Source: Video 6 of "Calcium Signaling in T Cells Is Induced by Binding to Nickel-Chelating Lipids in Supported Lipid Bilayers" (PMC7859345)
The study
The authors add Jurkat T cells, a human T-cell line, to supported lipid bilayers on glass and image calcium in the cells. They vary the amount of nickel-chelating lipid, DGS-NTA(Ni), which is used to anchor His-tagged proteins, and the protein ligand on the bilayer.

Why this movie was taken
It is one of the tests of bilayers that carry a protein ligand. The cells express a non-signalling rat CD48; the bilayer contains 10 wt% DGS-NTA(Ni) and 1236 molecules per µm² of rat CD2, which binds CD48. It is not listed as BSA-blocked. Cells are loaded with Fluo4-AM, a dye that brightens when calcium inside the cell rises (shown in grey). CD2 is not shown. Single panel, epi-fluorescence, 10x objective. Recording starts when cells are added; 150 frames, about 5 s apart, 750 s in all. Scale bar 50 µm.

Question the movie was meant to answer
Does calcium change in cells that meet this ligand-carrying bilayer, in what share of them, and how long after landing?

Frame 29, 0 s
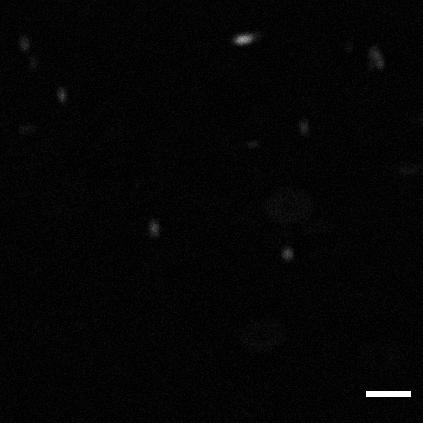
Jurkat T cells are settling onto a fluid lipid bilayer, and the question is whether contact alone makes them signal. Their rat CD48 has no signalling of its own; it should bind the bilayer's His-tagged CD2, held by nickel lipids, and pull the two membranes into close apposition. No T-cell receptor ligand is listed. In T cells generally, receptor triggering through Lck and ZAP-70 activates PLCγ1; the IP3 it makes releases calcium from the ER, and store depletion then opens Orai channels. Jurkat cells carrying signalling-disabled CD48 on CD2 bilayers have shown weak but real calcium signalling without a receptor ligand, attributed to local exclusion of the phosphatase CD45 (PMC7820804). Nickel lipid at 10 wt% might also engage cells directly, so a rise here would not by itself identify CD2 as the cause.

This labelled zero is not the start of the recording: 28 frames, about 140 s at 5 s per frame, have already passed. A few cells landed in that time. Two near one corner have held position for about 16 and 20 frames and one near the centre for a few, all at low, steady Fluo4, so 15 to 100 s of contact has not triggered them. Otherwise the population is sparse, about a dozen cells. The broad, faint discs are cells still above the focal plane; suspended and attached cells are stretched in different directions, so elongation reports height rather than shape. One cell is clearly brighter, but it is still drifting and sinking into focus, so it cannot be scored.

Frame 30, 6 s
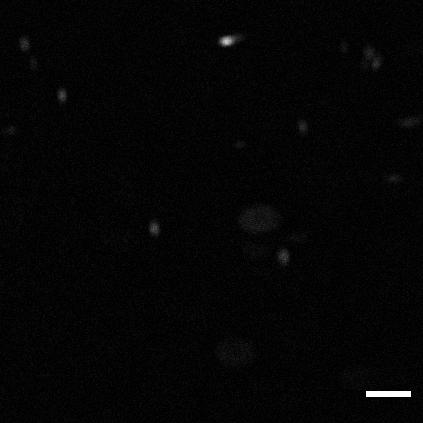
The population is still landing, with no convincing calcium rise yet. Several cells along one side of the field and one near the centre hold position, so they have probably reached the bilayer and been caught, by CD48–CD2 binding, direct nickel-lipid contact or simple adhesion. Their Fluo4 stays low and steady, meaning that these apparent contacts have not produced a detectable rise over this interval.

Other cells are carried the same general way by residual flow. The broad discs travel about 30 µm and the more compact drifters roughly 15–20 µm, as expected if flow slows close to the glass. The discs also tighten and brighten together, which fits sinking into focus rather than calcium entry. The brightest cell is drifting too, so its high signal probably predates firm attachment and should not be scored as a bilayer response. Near the far edge, one elongated object now resolves into at least two bodies, probably a small clump turning or loosening.

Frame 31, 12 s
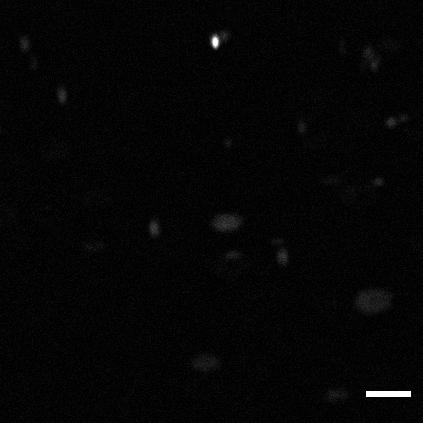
The cells are still being delivered and caught, and calcium in the caught cells remains low. At least seven, including the pair near one edge and the lone cell near the centre, have held position since the previous frame without brightening. The two longest-held, near one corner, have now sat on the bilayer for about 18 and 22 frames, roughly 90 and 110 s at 5 s per frame, with flat Fluo4. Contact by itself is therefore not enough to trigger a T cell promptly here; close contacts may have to grow first, and the wait may differ from cell to cell.

The brightest cell has become more compact and brighter, with a dim neighbour now distinguishable beside it. It still moved about 13 µm, so slower drift and sharper focus may explain the gain. A further calcium rise is possible, but would need a lasting increase after it stops.

Elsewhere, suspended cells keep sinking: the two large discs shrink and sharpen while travelling about 35 µm, and another broad disc arrives. Because landings are staggered, each cell needs its own time zero when delays are measured.

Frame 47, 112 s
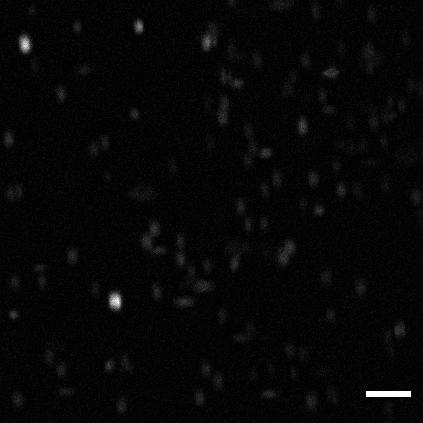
Two attached cells have now made the first convincing calcium rises. The cell near the field's corner had been held since well before the labelled zero at low Fluo4. It starts to creep up at about 74 s and brightens sharply between 99 and 112 s, about 36 frames after landing, or roughly 180 s at the recording's 5 s per frame. The other settled by about 50 s, climbed slightly from about 70 s and is intense by 99 s, some eight frames or 40 s after landing. Such delays fit receptor triggering at growing close contacts, followed by ER release and Orai entry, but CD2-driven apposition and nickel-lipid contact remain indistinguishable. The slow foot before each steep rise probably reflects modest release before it becomes regenerative.

One long-held cell may be rising modestly. Another bright cell has only just arrived and cannot yet be scored. Dozens more have landed and mostly stay low.

The brightest early cell dimmed on stopping, as did other new arrivals, so sinking cells probably pass through best focus just above the bilayer.

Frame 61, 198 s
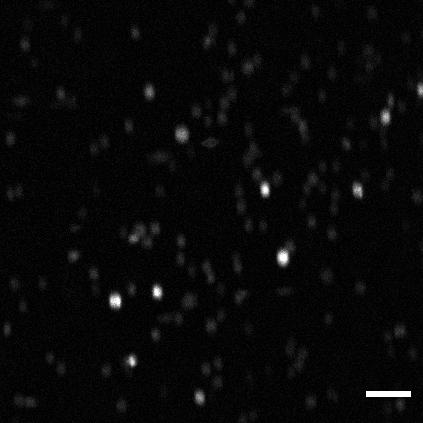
Attached cells are now responding in greater numbers, and calcium can come as pulses. The first corner responder falls back to its starting level within about a minute. The other early responder dims until about 161 s, then fires again by 174 s without moving. This reversal argues against focus, dye loading or a leaky membrane; the cells probably pump calcium out through SERCA and plasma-membrane ATPases, with renewed IP3-driven release and Orai entry making the second pulse.

At least five cells already held at low Fluo4 at 112 s have since brightened sharply. One of a touching pair climbs from about 161 s while its partner stays low, so the trigger looks cell-autonomous. Three others rise mostly within the last 12 s, after at least 70–85 s of contact.

Responders are still a small minority, under a tenth of roughly 140 cells, most of them silent. Several bright new arrivals cannot yet be scored. CD2 and nickel-lipid contact remain inseparable as causes.

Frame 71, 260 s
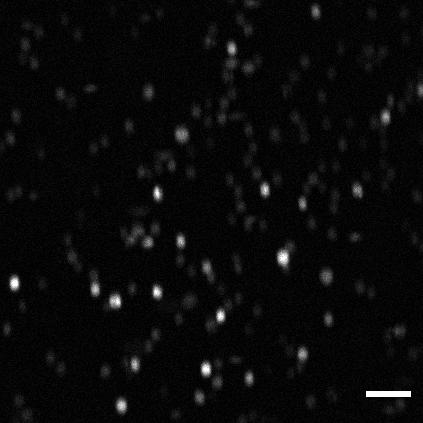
The response is spreading through the attached population one cell at a time. At least a dozen cells that were already held at low Fluo4 at 198 s have brightened without moving. Their onsets are scattered from about 205 to 260 s, so some waited at least a minute on the bilayer. Individual rises are abrupt: one cell goes from dim to intense between 248 and 260 s. This suggests a slow, variable approach to a threshold, probably growth of close contacts, followed by rapid ER release and Orai entry.

Onsets do not pass visibly to neighbours, and one responder's touching partner stays low, again favouring a cell-autonomous trigger.

Not every response is a short pulse. Several cells bright at 198 s remain elevated a minute later, consistent with sustained Orai entry, while one dims from about 229 s and then recovers by 260 s. Between 25 and 30 of roughly 175 attached cells, about one in six, are now clearly elevated, still a minority, partly because contact times differ. CD2 and nickel-lipid effects remain unresolved.

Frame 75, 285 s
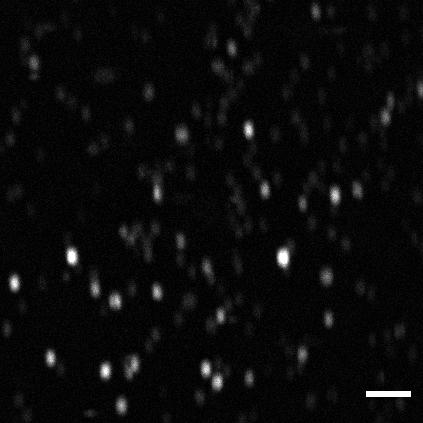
Attached cells keep crossing the threshold for calcium signalling independently, while calcium in earlier responders begins to fall. Six cells that sat dim at 260 s become bright without moving, three by 267 s and three by 279 s; a seventh rises more weakly. This is about the same recruitment rate as in the previous interval.

Each strong rise happens mostly within one 6 s step, although one cell brightens faintly first and keeps climbing to 285 s. Such steepness probably reflects regenerative IP3-receptor release from the ER, with Orai entry following. The cells touching that late riser stay dim. One new responder sits about 20 µm from an already bright cell, but the other onsets are scattered, so this gives little evidence of spread.

Several older responders fade over 10–25 s, probably as pumps outpace release and entry, though slight defocus at 285 s may add to the dimming. Most attached cells remain silent, and CD2 and nickel-lipid effects are still not separable.

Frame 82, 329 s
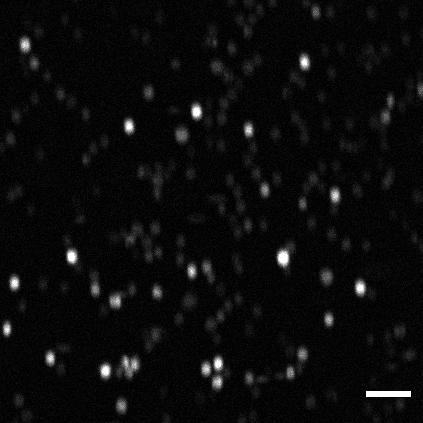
The attached cells are still being recruited to calcium signalling while earlier responders switch off, so the number bright at any moment understates the share that has ever responded. About ten cells held at low Fluo4 at 285 s have brightened in place, with onsets spread from about 298 to 329 s. Two near the centre brighten slightly first, then rise steeply over the next 6-12 s. That foot probably reflects modest IP3-driven release before regenerative ER release and Orai entry take over.

Meanwhile at least five responders sink toward their dim neighbours' level. One fades gradually from about 298 to 322 s, with focus recovered, so pumping out of calcium is a better explanation than blur. Others stay strongly elevated, consistent with continuing Orai entry.

One new responder lies within about 20 µm of two cells already bright for over 30 s. This does not look like rapid spread, and most onsets remain scattered, but local influence cannot be excluded. Most attached cells are still dim, and CD2 and nickel-lipid effects remain inseparable.

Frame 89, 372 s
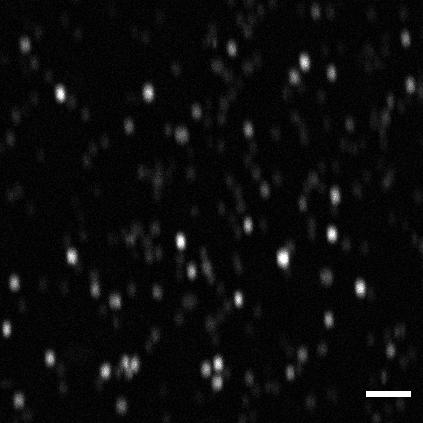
The attached cells are still switching on individually, at roughly the same pace, so the pool of silent but responsive cells is not exhausted. About a dozen cells that sat dim in place at 329 s have brightened, with onsets scattered from about 335 to 372 s. Most do so for the first time, but at least two had pulsed around 217–236 s and since fallen back, so a cell that has cleared its calcium can fire again. Several climb steeply over one or two frames, again suggesting a threshold followed by fast ER release and Orai entry.

One cell near the centre shows the sequence clearly: Fluo4 starts rising at 335 s, peaks at 341 s, then settles to a lower, still raised level by 372 s. That is probably an ER-release peak followed by a plateau held by Orai entry against the pumps. An older responder stays intense until 347 s, then falls sharply within 25 s while a nearby cell holds steady, so its calcium really dropped.

A bright cell near the far edge has no clear earlier counterpart there and cannot be scored. Most attached cells remain dim.

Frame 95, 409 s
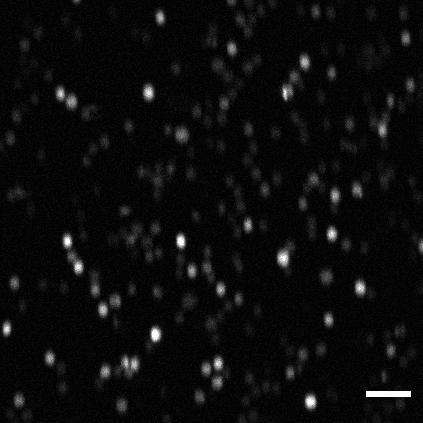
The attached population is still recruiting new responders at a similar rate. About a dozen cells that were dim at 372 s have brightened in place, with onsets spread from about 384 to 409 s. The steepest, among the lower cells, goes from low Fluo4 to intense within one 6 s step at the end, fitting a threshold followed by regenerative ER release and Orai entry.

Earlier responders keep switching off. At least five dim while nearby cells hold steady, probably because pumps outpace calcium entry.

One chain of three cells complicates the cell-autonomous picture: as the middle cell fades after about 378 s, its two neighbours fire at about 403 and 409 s. At least two other new responders also lie beside an already bright cell. Local influence, such as released ATP, is possible, but so are shared landing times or chance in crowded groups. Several onsets remain isolated, so a neighbour is not required. Most attached cells are still dim.

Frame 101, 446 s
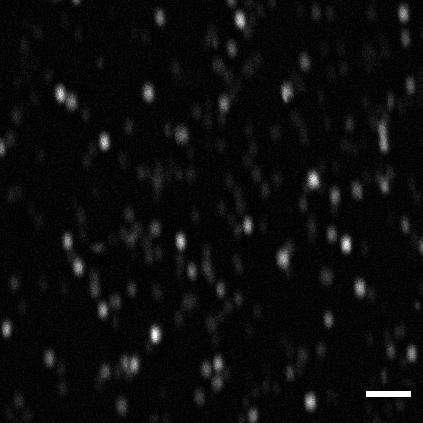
The attached cells are still being recruited one at a time, with no sign of the pool running out. About ten cells that sat at low or only slightly raised Fluo4 at 409 s have brightened in place, with onsets scattered from about 415 to 440 s. One goes from dim to intense between 415 and 421 s. Another, about 80 µm away, has been creeping up since about 397 s, climbs further at 421 s and is intense by 428 s, again fitting a small initial release before ER release and Orai entry take over. The dim cells touching it stay dim.

Several earlier responders decline. One about 20 µm from the first new responder was already fading before that cell fired, so its fall is gradual clearance rather than a switch tied to the neighbour. Along a cluster near the far edge, a cell beside an already bright one fires at 434 s. Such pairings leave local influence possible, but isolated onsets continue. The general softening at 446 s is probably defocus, so only falls already visible by 440 s count as calcium clearance. Most attached cells remain dim.

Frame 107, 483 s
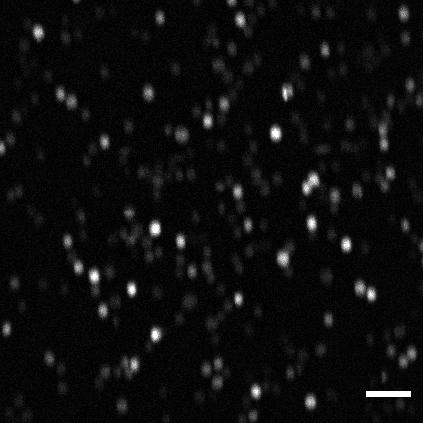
The attached cells are still crossing the calcium threshold one by one, perhaps slightly faster than before. About fifteen cells that were dim or barely raised at 446 s brighten in place, roughly half of them in the last 12 s. Because onset times vary this much and newcomers keep landing, one cluster of onsets does not establish acceleration.

Two cells in the lower central region are modestly raised at 452 s and intense by 459 s, well beyond any gain from refocusing. One stays intense through 483 s, while the other partly declines. This fits a small IP3-driven release that becomes regenerative, followed by Orai entry balanced differently against the pumps in each cell.

Three new responders touch or adjoin already bright cells, firing at about 459–465 s and 483 s, so local influence remains possible. Others fire with no bright neighbour, and the dim cells around one early responder stay dim. Meanwhile at least two responders fall back toward baseline in place, probably as pumps outpace entry. Most attached cells remain dim.

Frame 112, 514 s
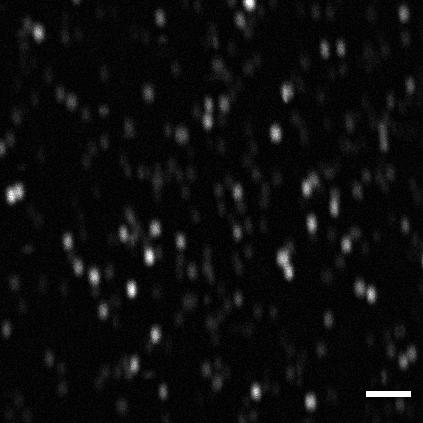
The attached cells keep switching on at a similar rate, and this interval gives the clearest case yet of neighbours firing in turn. In a touching pair near the field edge, both dim through 490 s, one cell rises faintly at 496 s and is intense by 502 s; its partner starts up at about 502–508 s and matches it by 514 s. A spreading signal such as released ATP could do this, but the two drifted in side by side and settled together at about 75–80 s, so their contact times were nearly identical and shared timing is just as good an explanation. In all, about ten cells brighten in place, several beside bright cells; others fire without one close by.

Two cells in the lower cluster climb over two or three frames rather than one, so the initial release probably becomes regenerative at different speeds.

Switching off now keeps pace with switching on: about as many responders lose half their Fluo4 as new ones appear. One near the edge pair fades to its neighbours' level by about 502 s, and another near the centre dims by 496 s. Dimming seen only at 514 s is not counted, because focus softens. Most attached cells remain dim.

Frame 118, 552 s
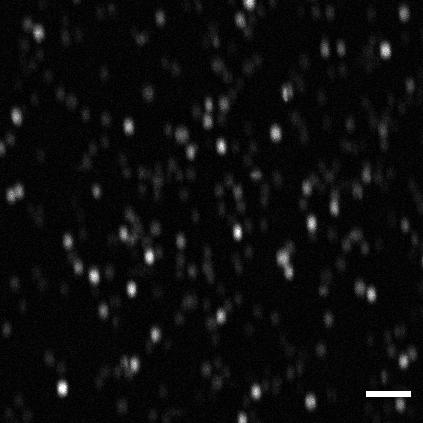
The attached cells are still crossing the calcium threshold one at a time, now over 9 minutes in. About ten cells that were dim or only slightly raised at 514 s brighten in place, with onsets from about 521 to 552 s; at least two of them had already pulsed minutes earlier. One near the centre goes from modest to intense Fluo4 by 521 s and stays high, suggesting release followed by sustained Orai entry, while dim cells close to it do not respond. A lower cell fires between 539 and 545 s with only dim cells nearby. These isolated onsets again show that a bright neighbour is not required. Another cell is raised at 527 s and intense by 533 s, so the initial release builds more slowly in some cells.

The edge pair that fired in turn now dims together: both are still bright at 533 s and have lost much of that signal by 552 s, when focus is sharp, so both probably clear calcium by pumping. Several other responders also fade beside steady cells. Most attached cells remain dim, and CD2 and nickel-lipid effects remain inseparable here.

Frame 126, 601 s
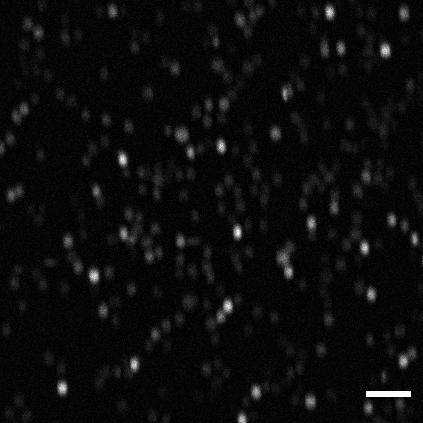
The attached cells are now switching off at least as fast as new ones switch on. Only about seven cells that were dim at 552 s brighten in place, over a longer interval than last time. This may be the first slowing, but the count is too small to be sure. Onsets are still scattered: one cell fires by 558 s, others by about 570 and 576 s, one between 583 and 595 s, and one is weakly raised at 595 s and intense by 601 s. That last cell touches a cell already bright at 552 s, but the cell firing at 583–595 s has only dim cells close by.

A central cell falls between 558 and 576 s while a nearby responder stays bright, then regains full intensity by 595 s. Its neighbour drops by then, so focus cannot explain the reversal. Calcium was probably pumped out, then renewed by IP3-driven release and Orai entry. Another responder collapses mostly between 552 and 570 s. Most attached cells remain dim.

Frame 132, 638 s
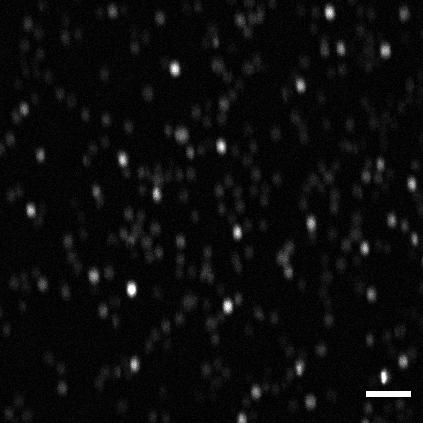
The attached cells are switching on and off in near balance. About ten cells that were dim in place at 601 s brighten, with onsets scattered from 607 to 638 s, while about as many responders lose half their Fluo4, so the number elevated does not grow even though cells keep landing. At least two of the onsets are second pulses: one cell that was intense from about 459 to 550 s had returned to a low level and is intense again by 638 s.

One cell goes from low Fluo4 to intense within the first frame step and stays high, suggesting ER release followed by sustained Orai entry. An isolated cell is still dim at 626 s, bright at 632 s and brighter at 638 s. Another is modestly raised at 632 s and intense by 638 s, while the dim cell beside it stays silent, so those triggers again look cell-autonomous.

In one close pair, a cell rises from about 620 s as its bright neighbour fades, so local influence remains possible. An adjacent pair near the edge dims together by about 620 s, before the softer focus at 626 s, and several other responders also fade, probably as pumps outpace entry. One new responder peaks by about 620 s and partly declines by 638 s. Most attached cells remain dim.

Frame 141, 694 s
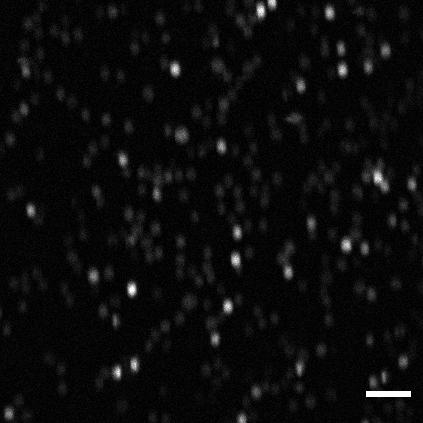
The attached cells keep firing, now past 11 minutes, although some are doing so for the second time. About a dozen cells that were dim at 638 s brighten in place, with onsets from about 645 to 694 s; one of them had fired at about 421 s, returned to rest and now pulses again. One near the centre is intense by 657 s and stays high, probably ER release followed by continuing Orai entry. Another is slightly raised at 676 s and intense by 682 s. By contrast, a cell in the upper-central row peaks near 657 s and is much dimmer by 676 s, so some triggers produce only a brief pulse.

In one cluster near the edge, a dim cell beside a raised one starts up by 645 s and is intense by 651–657 s; the first later fades. A third cell, faintly visible against it just before, becomes bright by 676 s, so three adjoining cells fire in sequence. That could be local influence, but shared conditions or chance in a crowded group would look the same. Several onsets lie about 20 µm from bright cells; at least one does not.

Several older responders fade while others hold, probably through pumping. Most attached cells remain dim.

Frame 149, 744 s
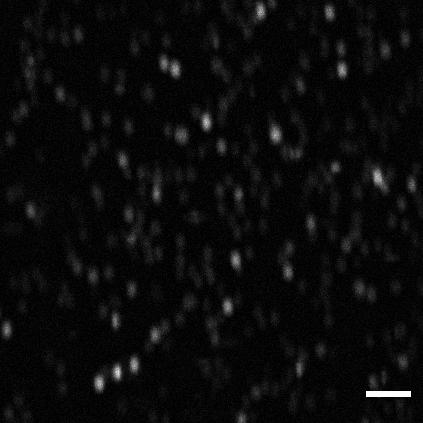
Calcium onsets continue as the recording nears its end, but most now come from cells that have signalled before. About ten cells that were dim at 694 s brighten in place, and at least five of these are second pulses. One is modestly raised at 713 s, intense by 719 s and still high at 744 s, with no bright attached cell within about 50 µm; it had also been intense at about 477–483 s and returned to rest in between. Another, raised at 738 s and intense by 744 s, had likewise pulsed from about 477 s. So this continued activity partly reflects cells that cleared their calcium, probably refilled their stores, and fired again; first-time recruitment now looks slower than it was around 450–500 s.

First responses still occur. One cell in the low row goes from dim to intense in a single frame by 713 s, about 25 µm from a cell already bright, and another fires beside a bright neighbour by 719 s, so local influence remains possible.

At least four older responders fade, several clearly before focus softens at 744 s, probably as pumps outpace entry. Most attached cells are dim now, but because responders switch off, the cumulative share is larger than this snapshot shows.

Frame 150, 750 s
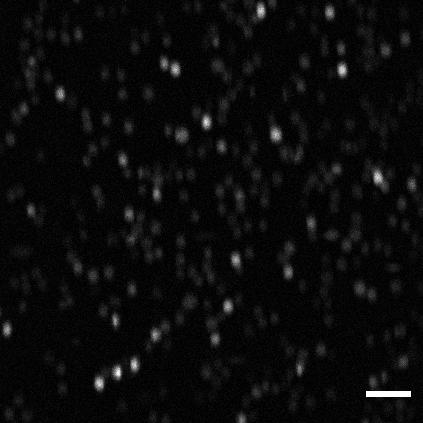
One attached cell is firing for a second time as the recording ends. This cell, on the side of the field away from the bright central group, was modestly raised at 744 s and is bright at 750 s. It has been on the bilayer since before the labelled zero, stayed quiet for about six minutes, signalled from about 359 s to beyond 480 s and then rested. Focus has sharpened, but the dim cell touching it gains far less, so its calcium probably rose, perhaps as a small release became regenerative. It has no strongly bright cell within 50 µm, again fitting a self-contained trigger. At least one other cell brightening over this step has also fired before, so the end of the movie shows repeated signalling and says little about whether new recruitment goes on.

A central cell fades over the same step despite better focus, probably as pumps outpace entry. Most other bright cells hold, including the row of three low in the field, consistent with sustained Orai entry.

Most attached cells end dim, but some have already pulsed and late arrivals had little contact time, so the final snapshot underestimates the responding share. This movie alone cannot say whether CD2 or nickel lipid triggers them.

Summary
Jurkat T cells sink onto the bilayer, are held in place and switch on calcium signalling one cell at a time. The first cells landed up to 20 frames before the labelled zero and stayed quiet at first. The first convincing rises come at about 99–112 s. About one in six of some 175 cells is elevated at 260 s; the share peaks near 23% at 410–483 s and falls to about 12% by 750 s. From about 480 s responders switch off at least as fast as others switch on, and late onsets are increasingly second pulses rather than new recruits.

Most rises take one or two frames, some after a faint foot, and typically last about a minute or two. In T cells generally this fits IP3-driven ER release followed by Orai entry, with pumps ending the pulse. Close contacts growing until they exclude CD45 could explain the variable wait, but no contact, phosphatase or receptor is imaged.

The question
Calcium clearly rises in cells already attached and dim: compare 260, 409, 601 and 750 s. Of 256 cells followed for at least 40 frames (about 200 s), about half responded. The first rise came a median of about 150 s after landing, with the middle half between roughly 100 and 220 s. These delays use 5 s per frame, from 150 frames in 750 s; the printed labels run at 6.2 s per frame from frame 29, so they stretch durations by about a quarter. Two clear cases took about 40 s and 180 s.

CD2 binding looks unlikely to be the main trigger. Measured the same way, about 40% of cells respond on the ligand-free 10 wt% nickel bilayer, with similar delays, but under 10% on the BSA-blocked 10 wt% bilayer although it carries nearly twice as much CD2 (2321 per µm²). Antibody-coated glass (OKT3) gives about 80%, faster. The likelier trigger is direct contact with the nickel-lipid bilayer or unblocked surface defects. Nickel itself is not proven: the ligand-free 2 wt% bilayer still gives about 28%. These are single movies, and slower landing on the blocked bilayer may lower its share.

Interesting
1. Many cells respond more than once: roughly one rise in five is a repeat, and most of those in the last minute are. One of a side-by-side pair is bright at 409 s, dim at 601 s and bright at 750 s. Multiple calcium peaks are also reported for such cells on CD2 bilayers (PMC7820804). Contact may trigger repeatedly, or stores may refill and release again. I am confident of the re-brightening, not its cause. Per-cell traces with Orai or PLC inhibitors would test it.

2. Neighbours sometimes fire in turn, as in the edge pair at 502 and 514 s, but that pair landed together. Across the movie, cells within 20 µm share first onsets within three frames no more than shuffling predicts (4 pairs against about 3). Strong coupling is therefore unlikely, though coupling in only a few pairs would be missed. Adding apyrase would test for released ATP.

3. Attached cells stay within about 2–3 µm from 260 to 750 s, whether silent or responding. Cells on the ligand-free and BSA-blocked bilayers barely move either, so CD2 is not needed for this, and nickel contact may not be. I am confident they stay put, unsure why. Contact imaging while adding imidazole, which releases His-tagged protein and nickel contacts, would help.

